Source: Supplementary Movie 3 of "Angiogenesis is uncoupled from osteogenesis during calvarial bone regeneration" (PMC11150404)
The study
The authors drill a small hole in the parietal skull bone of mice, cover it with a chronic cranial window, and use intravital multiphoton microscopy to follow blood vessels and new bone as the lesion heals.

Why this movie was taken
It is part of the description of blood flow in the early vessel network growing in the lesion. It is a real-time recording in an anaesthetised living Flk1-GFP reporter mouse, 7 days after the injury, at the outer edge of the lesion. There is no mutation or drug treatment under test. Green: Flk1-GFP, marking the endothelial cells that form the vessel walls and sprouts. Red: TexasRed-dextran (70 kDa) injected into the bloodstream, which labels the plasma in the vessel lumen. Red blood cells exclude the dye and appear as dark objects against the red. Second-harmonic signal from bone collagen is shown in blue in the related figure. Single panel; no clock or scale bar is visible in the frames supplied, and the frame interval and field size are not known.

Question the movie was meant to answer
How do blood cells and plasma behave in the different parts of this young vessel network, including its sprouts?

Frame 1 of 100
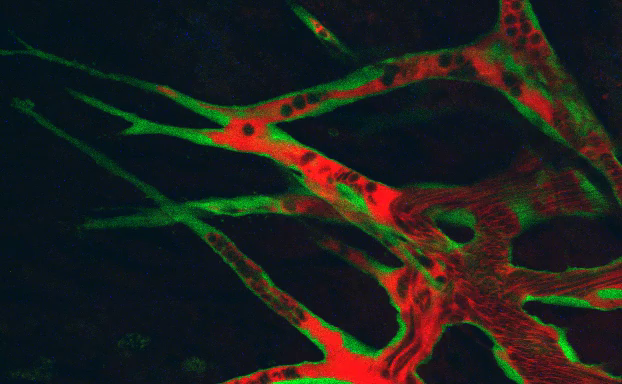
Seven days after the drill injury, endothelial cells are building a new vessel network at the lesion's outer edge, and blood already runs through part of it. Flk1-GFP, which reports the VEGF receptor-2 gene, marks the vessel walls and the slender sprouts. From other tissues we know that tip cells lead such sprouts toward VEGF from poorly oxygenated tissue, while the cells behind them open a lumen and later connect to neighbours, allowing through-flow. Dextran marks plasma, and red cells appear as dark shapes excluding it.

The network is functionally uneven. In the wide junctional vessels, red cells are smeared into dense streaks, as expected if they move appreciably during the scan, so these are probably the perfused routes. The adjoining branch instead holds bright plasma with separate, round red cells, implying slow or stalled flow, and a sharp border divides it from the stream. It does not look blind: beyond the base of two sprouts its lumen continues into an arch and a far limb. The sprouts taper into GFP-positive processes without detectable dextran, so their ends probably lack an open lumen; one carries a column of red cells partway along. Dextran appears largely confined to vessels, with no obvious leak. The recording can now test whether cells and plasma enter, pause or reverse in the loop and sprouts; one frame cannot give direction.

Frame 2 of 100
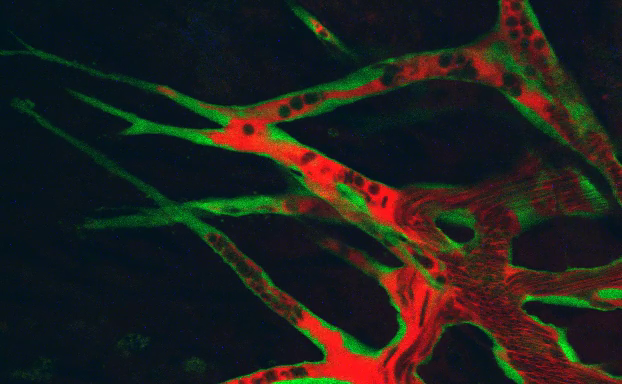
Blood is streaming through the wide junctional vessels while the adjoining branches and sprouts barely exchange their contents, so the split suggested earlier holds over time. In the junction the red-cell streaks form a new pattern between frames, as expected if the cells there are replaced within one frame interval. In the neighbouring vessel below, individual elongated cells have given way to others with more plasma between them, which suggests slower but real transit and uneven delivery of red cells.

By contrast, the lone red cell where the two upper sprouts meet stays put, and the trio in the arch beyond it shifts by only a fraction of a cell. In the plasma-rich branch nearer the stream, a few cells rearrange, perhaps nudged by pressure or shear at the branch mouth. The column in the long sprout keeps its place, although its open end moves by about a third of a cell, probably because a blind-looking end offers no outlet and so little pressure difference to drive flow. Two frames cannot separate a slow drift from an oscillation. The endothelial walls are unchanged, as expected on this timescale.

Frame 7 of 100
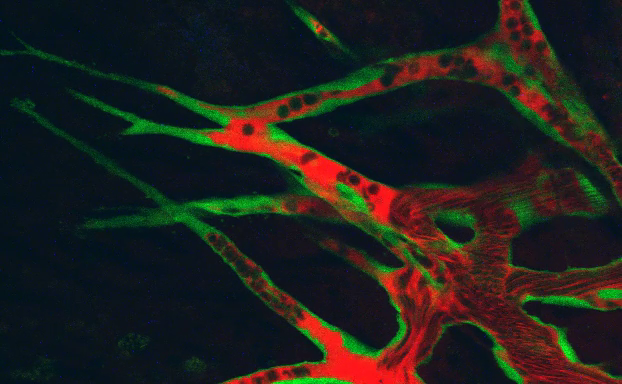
Blood continues to bypass the sprouts: the lone red cell where the upper sprouts meet, the trio beside it and the column in the long sprout all hold their places while the junction's streaks keep renewing. The earlier small shifts did not build into progress, which favours jitter or slight oscillation over transit.

Exchange is concentrated where stagnant and flowing blood meet. At the mouth of the plasma-rich branch, red cells regroup and change apparent shape, probably tumbling or crossing the focal plane, but no stream enters the branch. The curved streaks and shifting but persistent border suggest that the current turns past the opening and stirs only its contents nearby.

The vessel below the junction alternates between plasma gaps and dense streaks, so red-cell delivery there is intermittent; uneven partitioning at the branch point could explain this. In the far limb of the upper loop, cells also rearrange slowly, while those along the arch barely move, so an open lumen with plasma does not guarantee through-flow.

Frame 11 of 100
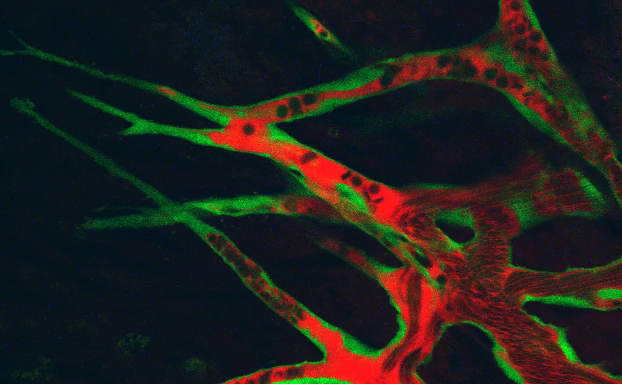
Red-cell delivery to the vessel below the junction remains intermittent: crowded streaks give way to a plasma-rich stream carrying only a few long red-cell trails. Its neighbour on the other side of the junction stays densely streaked, so this looks like a local dip in haematocrit rather than a network-wide pause, and it fits plasma skimming at an asymmetric branch point.

In the loop's far limb, red cells make net progress: two adjoining cells move together by more than a cell diameter up toward the arch crest, where others already sit close together. Blood can therefore enter the arch from this side, although the trio farther in hardly moves.

A dark, rounded cell now stands out at the tip of the endothelial partition dividing the junction. A similar, less distinct profile has lingered there, so this is probably a cell held in a low-shear pocket or adhering to the wall. Its identity as a red cell or leukocyte is uncertain.

At the plasma-rich branch mouth, the blood-plasma border shifts both ways, and the red cells jostle without net entry. New rod-like profiles fit discs turned edge-on, supporting tumbling. The long sprout's column holds its place.

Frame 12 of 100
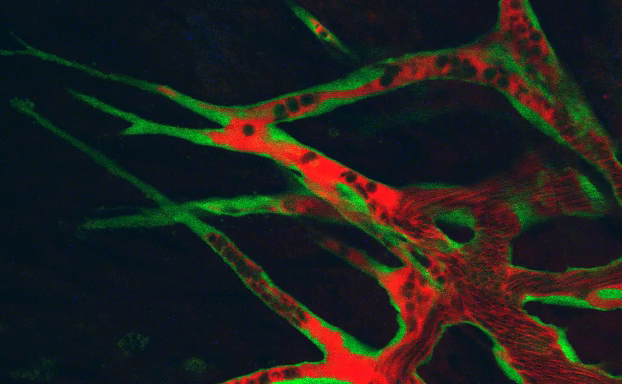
The vessel below the junction now receives red cells unevenly in both number and speed. The long trails beside its outer wall have given way to several separate, rounded cells suspended in plasma, while streaks persist along the opposite wall, where blood bends in from the main stream. Because red-cell shape here depends on motion during the scan, the rounded cells have probably slowed in a low-shear pocket beside a faster lane. The earlier plasma-skimming reading is therefore incomplete: local speed fluctuates along with haematocrit, probably as the main stream shifts how it divides. The junction and its other outlets stay densely streaked, arguing against a network-wide drop in flow.

A smaller, less distinct dark profile remains at the partition tip, consistent with a retained cell turning or shifting in focus, though replacement is possible.

At the plasma-rich branch mouth, red cells regroup again without clear net entry. The deeper cells and the long sprout's column barely move, so the changing flow nearby still does not drive blood through them.

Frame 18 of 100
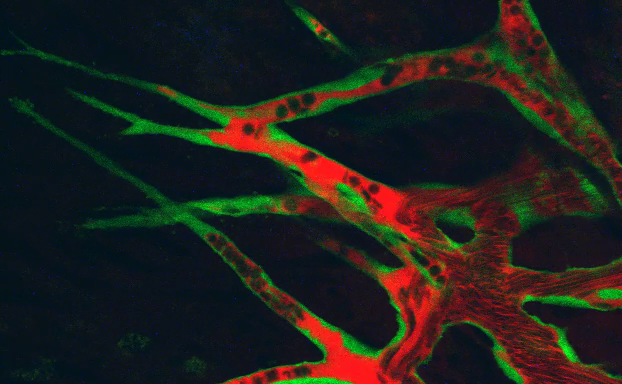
Blood in the vessel below the junction slows and speeds up repeatedly, so the rounded cells seen earlier marked a brief slow phase rather than a lasting low-shear pocket. Those cells give way to long trails, then short, separate profiles and trails recur. Cardiac or respiratory pulsatility could drive this, as could shifting flow division at the junction; without a known frame interval, the rhythm cannot be assigned.

In the loop, the pair of red cells from the far limb climbs a further two or three cell diameters and joins the row at the arch crest. Red cells are therefore entering the arch and piling up behind cells that barely move, while the far limb behind them refills with new ones.

At the plasma-rich branch mouth, hooked trails repeatedly curve around the small tissue pillar, strengthening the view that the stream turns past the opening and stirs the bordering plasma without flushing the branch. A second rounded cell, with a smaller profile beside it, has joined the one at the partition tip, supporting retention in sheltered flow or adhesion.

The arch trio and the long sprout's column hold their places. A small dark profile, seen first beside the trio, then at the arch's opening and now beside the lone cell, is probably one small mobile body, perhaps a platelet or edge-on red cell, so plasma between these held cells is not fully still.

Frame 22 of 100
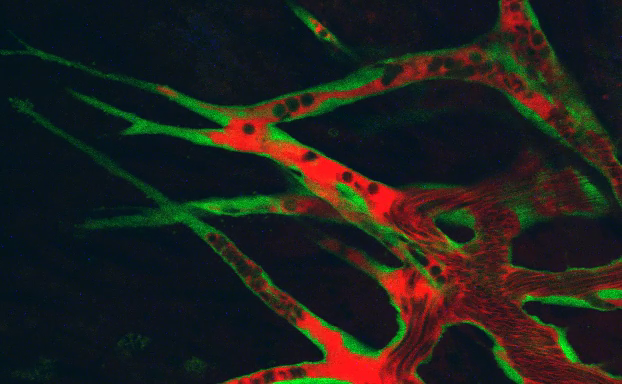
Blood in the vessel below the junction goes through another fast-slow-fast cycle, while the stagnant branch beside the junction is stirred without being flushed. In that vessel, dense streaks give way to broad, separate red cells in plasma, then return as fine parallel trails by this frame. The recurrence strengthens the case for pulsatile flow or repeated shifts in flow division at the branch point, though neither source can be identified.

Inside the plasma-rich branch, one red cell shuttles by a little over a cell diameter along the axis, while its neighbour nearer the mouth hardly moves. Such unequal motion fits weak recirculation driven by the passing stream better than bulk inflow. Most of the rod-like profiles there disappear, by turning, leaving focus or rejoining the stream.

The small profile beside the lone cell is gone, and a similar one now lies under the arch trio, so a small body may be drifting back and forth between them. The partition-tip cells and the long sprout's column remain. In the loop, the newly arrived pair now sits within the crest row, while red cells in the far limb still show as separate shapes but are replaced from frame to frame, so exchange stops at the packed crest.

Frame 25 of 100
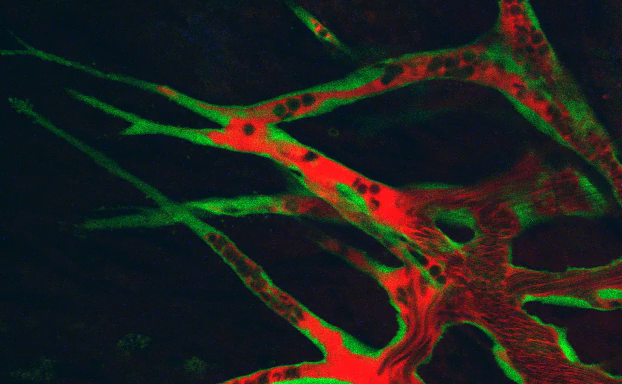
Within the plasma-rich branch, red cells swing back and forth without being carried through. The deeper round profile, and a rod-like one beside it, shift toward the mouth, return, then shift again by this frame, while the cell nearest the mouth stays almost put. The round and rod-like profiles also swap order, so the earlier "shuttling cell" may really be two discs tumbling in turn. Another profile appears nearby, though it could be a cell coming into focus. Bright plasma now bulges further into the stream beside the pillar, which fits small pressure oscillations exchanging plasma at the mouth, as well as stirring by the passing flow.

The vessel below the junction slows and then streams again, but separate cells still linger in its outer corner beside long, fast trails. The slow phase I described earlier therefore seems to act together with a sheltered pocket.

The partition-tip cells, arch trio and long sprout's column hold their places, so these pulsations barely move cells there.

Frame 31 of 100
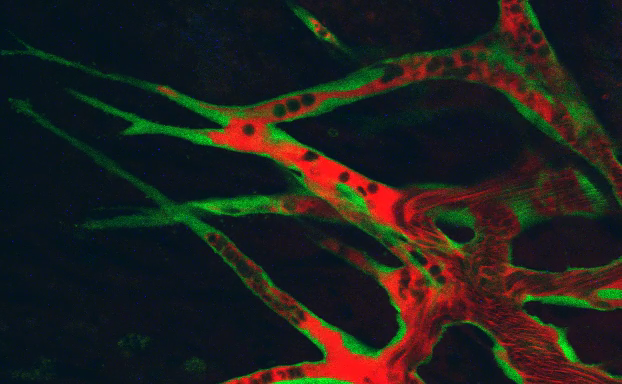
Red cells in the plasma-rich branch rock repeatedly without entering or leaving. The deeper round cell reverses almost every frame: it moves inward, returns toward the mouth, withdraws, returns and withdraws again, covering about one and a half cell diameters and ending on the inward side. The cell by the wall nearer the mouth barely moves, and neither do those farther in, so the agitation is very uneven over a few cell lengths. Unequal drag or local recirculation could explain this better than bulk flow; turning changes the cells' outlines but is too small to account for the displacement.

At the mouth, the stream's border first breaks into short streaks, then sharpens into smooth hooks around the tissue pillar, supporting flow past the opening rather than into it.

In the vessel below the junction, the outer corner collects a cluster of red cells, clears to mostly plasma, then holds separate cells again, while trails pass beside it. This pocket is therefore slow but exchanging, unlike the partition tip, where the same-looking pair remains. The lone cell and sprout column are unmoved, and the arch trio keeps its place while the crest row beyond it stays packed.

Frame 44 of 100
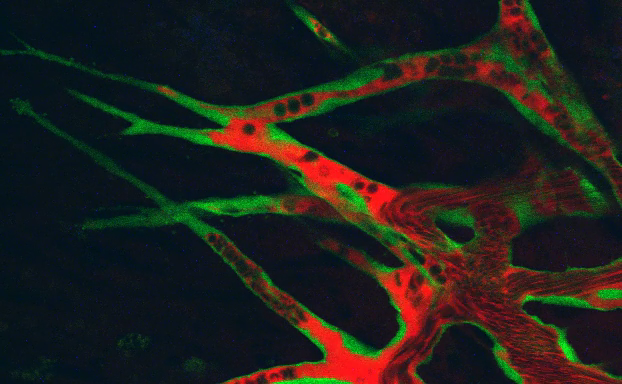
Red cells in the plasma-rich branch still oscillate rather than flow through. The deeper round cell comes up beside its nearly fixed neighbour and withdraws again at least four times, by up to more than two cell diameters, and ends close beside it; the inward position I last noted was one phase of the swing, not a net shift. It changes direction in most frames, so frames probably undersample a faster rhythm. A rod-like profile beside them fades and reappears, and a faint ring lies deeper in, probably a cell partly out of focus. Small pressure swings or recirculation from the passing stream would explain this, and neither requires through-flow.

In the vessel below the junction, red-cell clusters give way to long trails, then to a few separate cells in plasma along the outer wall, while streaks hug the opposite wall. Flow there remains skewed and intermittent.

In the upper loop, the packed crest cells creep toward the trio by a fraction of a cell. In the far limb, red cells appear as distinct, closely spaced discs but are renewed from frame to frame, so they move slowly enough to keep their shape without being held. The arch trio, lone cell, partition-tip cells and sprout column hold their places.

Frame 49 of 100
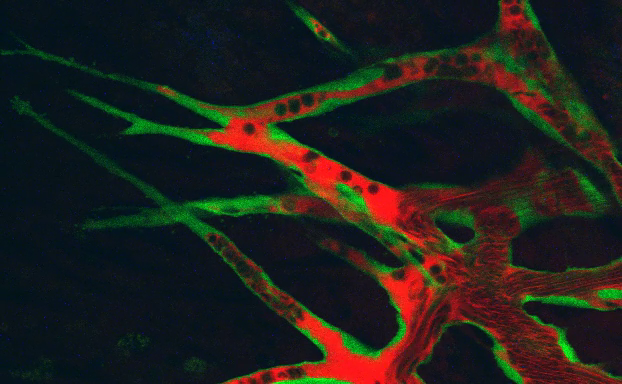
Red cells in the plasma-rich branch still rock rather than advance, and the deeper round cell reverses at every frame. It withdraws inward from its neighbour, comes partway back, withdraws, returns and withdraws again, over about one and a half cell diameters, while the neighbour stays nearly fixed. The open end of the long sprout's column also steps back and forth in most frames, by up to about a third of a cell, while the vessel walls stay still, so the rhythm is probably not confined to the branch mouth. Pressure pulses could be the source: under isoflurane a mouse heart beats about eight times a second (PMC4858227), a rate that frames could easily undersample, although nothing here identifies the heartbeat. Even so, blood keeps turning past the mouth, where hooked trails blur and re-form beside the tissue pillar.

In the vessel below the junction, long trails spread across much of the lumen, then concentrate along the inner wall. Rounded cells reappear in the outer pocket before it becomes mostly plasma again. One dark cell remains in that pocket's far corner, so exchange there is incomplete.

The partition-tip cells vary in contrast, probably through focus or turning. In the upper vessel that joins the far limb, a group of red cells that had been nearly still slides down toward the far limb. The arch trio and lone cell stay put.

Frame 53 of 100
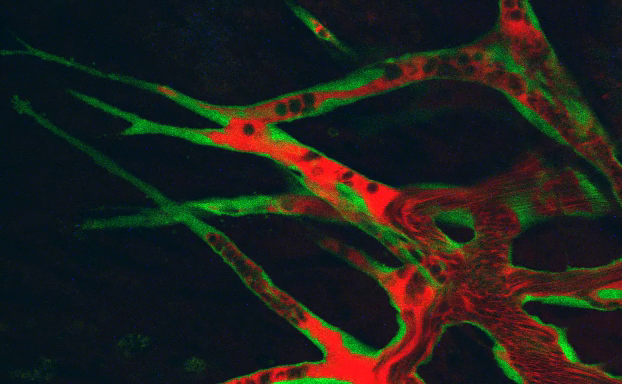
The upper vessel that feeds the loop's far limb unblocks: the red cells that had filled it slide down and out within a few frames, and bright plasma replaces them, with one cell left near the top. Red cells in a stalled-looking segment can therefore be cleared abruptly once they begin to move.

Red cells are meanwhile gathering in the outer pocket of the vessel below the junction while a faster stream bypasses them. Faint trails there give way to elongated profiles, then to a lobed cluster that changes shape but is still present, now as one broad, uneven dark patch. Slow recirculation beside the stream would hold and tumble cells this way; the patch is more likely several overlapping red cells than one leukocyte, but this plane cannot settle it. Below it, blood narrows into smooth, dark trails separated by cell-poor plasma, so plasma and red cells keep travelling in distinct lanes.

In the plasma-rich branch, the deeper cell shifts toward its fixed neighbour, withdraws and alternates between round and tilted outlines, so it both turns and moves, by about a cell diameter. Smooth hooked trails skirt the mouth without entering. The lone cell, arch trio, partition-tip pair and sprout column remain held.

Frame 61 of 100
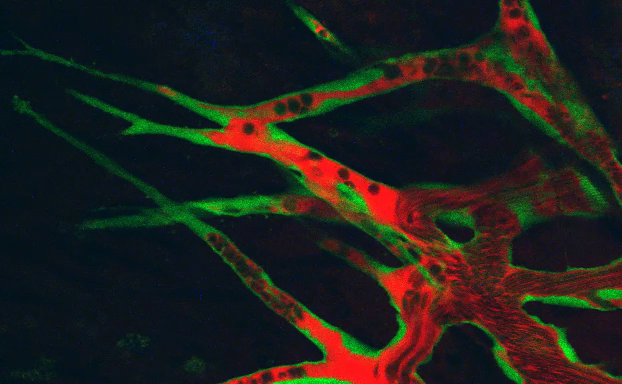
The outer pocket of the vessel below the junction keeps capturing, turning and releasing red cells. The broad dark patch I noted last breaks into elongated profiles and then separate rounded cells, so it was probably overlapping red cells rather than one leukocyte. Looped trails then sweep through the pocket before a new cluster forms, fitting slow recirculation or a tightly curving path beside the faster lane. Two rounded cells appear briefly at the inner bend of the inlet and are gone by this frame, so slowing is not confined to the pocket.

In the plasma-rich branch, the deeper cell keeps rocking by about two cell diameters, lying close beside its neighbour three times and withdrawing each time. These near positions come with short profiles, rounded cells or smooth loops in the pocket, so pocket slowing and outward movement do not simply go together. A shared pressure rhythm with a lag, or separate local swirling, would both fit.

The upper vessel that lost its red cells stays plasma-rich near its mouth, so the clearance was not a flicker. At the partition tip, one cell persists while its companions vary. The lone cell, arch trio and sprout column remain held.

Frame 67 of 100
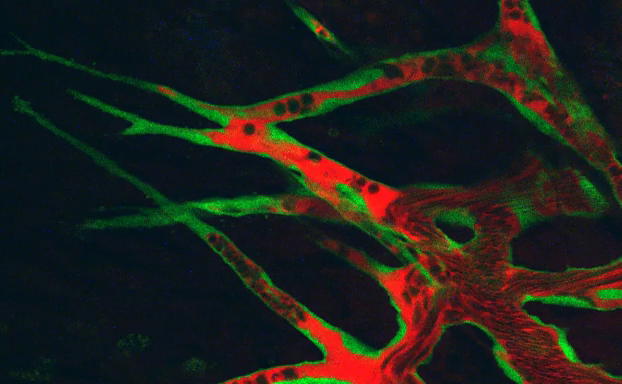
Flow in the outer pocket of the vessel below the junction still switches between slow and fast. A red-cell trail loops through it, lengthens into streams, breaks into short separate cells, becomes fine trails and another loop, and ends as a group of rounded cells in plasma. Cells therefore keep passing through a curved, slow path instead of accumulating there.

In the plasma-rich branch, the deeper cell moves close to its fixed neighbour, withdraws for several frames, then returns closer than before, over nearly two cell diameters. Pocket slowing meets an outward position at the end, but not in the earlier slow phase, when the cell was withdrawn. One pressure rhythm could still drive both with a lag, particularly since the scan reaches them at different moments; independent local swirling could also contribute.

Trails still curl at the branch mouth without entering. At the arch crest, the packed red cells continue to inch toward the trio, which itself stays still. The lone cell and sprout column remain held, and one partition-tip cell persists.

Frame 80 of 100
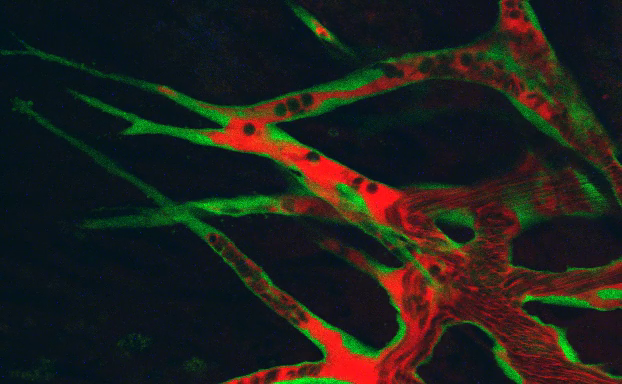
Cell-poor plasma now collects around the partition tip and streams off it between the junction's outlets, so phase separation begins at the branch point itself. One dark cell stays at the tip while a bright plasma lane opens behind it, then partly fills again. Flow dividing there probably leaves a slow, red-cell-depleted wake that favours retention and plasma skimming. A second, elongated dye-free body between the partition's endothelial strands has drawn back from the tip and nearly vanished, leaving plasma in its place; it could be an unlabelled cell crawling away or a tissue cleft closing.

In the vessel below, the outer pocket's rounded cells give way to looping trails, a faint smear in plasma, trails again and finally a broad overlapping patch, repeating the capture-and-release cycle. The junction and the limb beside the tissue pillar remain densely streaked, so the slowing stays local.

The plasma-rich branch's deeper cell still swings beside its fixed neighbour, and hooked trails still turn at the mouth. In the side vessel at the long sprout's base, the row of red cells rocks and now advances toward the plasma-filled opening with extra cells in it, showing exchange there, while the sprout column, lone cell and arch trio remain held.

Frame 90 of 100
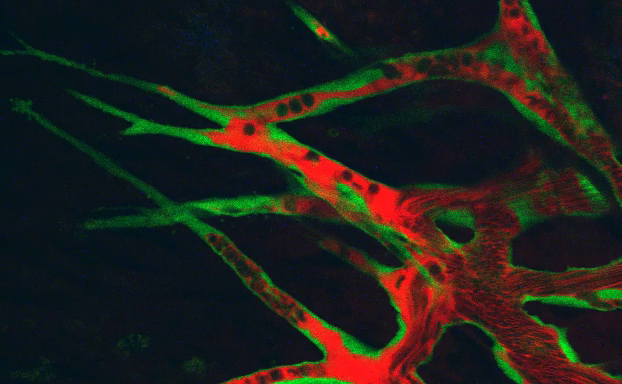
Plasma and red cells keep separating at the branch points, and by this frame the stream's border at the mouth of the plasma-rich branch has given way locally. Hooked trails around the tissue pillar were present until just before; now a tongue of plasma reaches past the mouth beside the pillar, with a few rounded cells along its edge. It is the furthest such excursion so far, larger than the bulge I noted earlier. A brief slowing or pressure dip in the passing stream could let branch plasma spill outward, although the deeper cell has just withdrawn inward, so simple bulk outflow is unlikely.

That cell swings close to its neighbour and away several times. A second profile, sometimes rod-like and sometimes round, travels with it, so the rocking includes real displacement as well as turning.

The outer pocket's patch dissolves into long trails, clears largely to plasma, refills with looping streams and ends with one curved cell. The dye-free body beside the partition is now gone, and plasma fills the gap. In the side vessel at the long sprout's base, red cells still rock but stay nearer the opening than before. The sprout column, lone cell, arch trio and one partition-tip cell remain held.

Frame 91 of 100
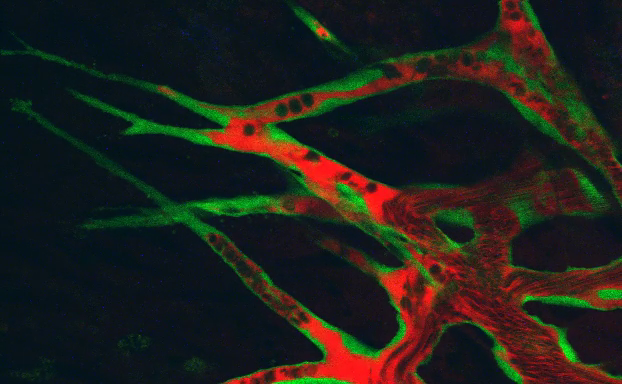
The main stream retakes the mouth of the plasma-rich branch within one frame interval, so the plasma tongue I described last was a brief excursion, not the start of drainage. Curved red-cell trails now fill the space beside the tissue pillar, and the border is sharp again and lies closer to the branch. The two cells just inside shift only slightly, if at all, so the stream probably exchanged fluid at the opening without flushing the branch.

The outer pocket of the vessel below does the opposite: its looping trails break into a loose cluster of rounded and elongated cells in plasma, as in earlier slow phases. Smooth trails at one site with slowed cells at the other argue against simple in-phase slowing, although a lag or scan timing could contribute. Plasma lanes also widen at the entrances to two junction outlets, fitting renewed uneven partitioning. The partition-tip cell, lone cell, arch trio and sprout column remain held.

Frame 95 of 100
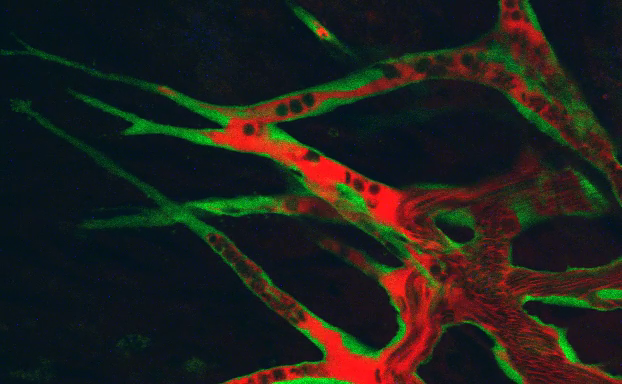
Slow, cell-poor blood now appears at the inlet of the vessel below the junction, while its outer pocket returns to streaming. The pocket's loose cluster stretches into long trails, a few short profiles reappear along the outer wall, and a smooth loop then sweeps through. Meanwhile a rounded dark profile, then a patch of plasma with blurred cells around it, forms where the inlet splits from the junction. Slowing therefore shifts between neighbouring sites, probably as the dividing stream swings and leaves a transient low-shear zone at the bend. This fits local flow switching better than a uniform pressure dip, although scan timing could contribute.

In the plasma-rich branch, the deeper cell moves close to its neighbour, withdraws and returns, now beside a rod-like profile. Smooth trails and wider plasma lanes still curve around the pillar without entering. The partition-tip cell gains a companion, while the lone cell, arch trio and sprout column remain held.

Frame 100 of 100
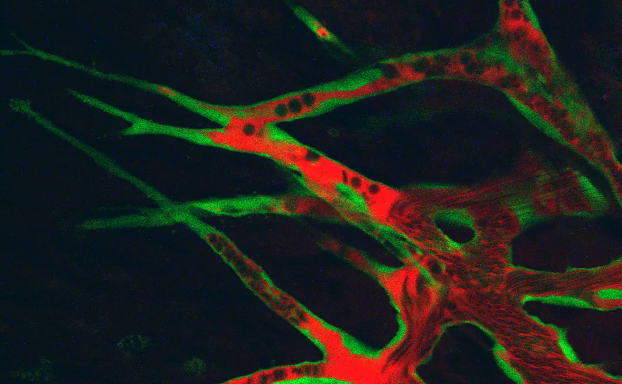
The young network ends the recording still split between through-flowing vessels, slowly exchanging limbs and held blood in the sprouts. In the vessel below the junction, the plasma patch at the inlet fills with streaks again, so that slow zone was transient. The outer pocket crowds with long trails, breaks into a cluster of rounded cells, then streams again by this frame.

In the plasma-rich branch, the deeper cell and its rod-like companion alternate between near and far from the fixed neighbour, over about one and a half cell diameters. Their largest withdrawal coincides with the pocket's slow phase, when a curved trail also brings plasma around it at the mouth. This inward displacement beside a plasma-rich mouth recalls the earlier tongue and fits local recirculation together with pressure pulses.

One partition-tip cell remains as a companion comes and goes. The lone cell, arch trio and sprout column end the recording without real progress, yet the crest row in the arch has crept some two to three cell diameters toward the trio since the start. Plasma-filled lumens here therefore precede, or at least do not ensure, perfusion, and a loop can take in red cells without passing them through.

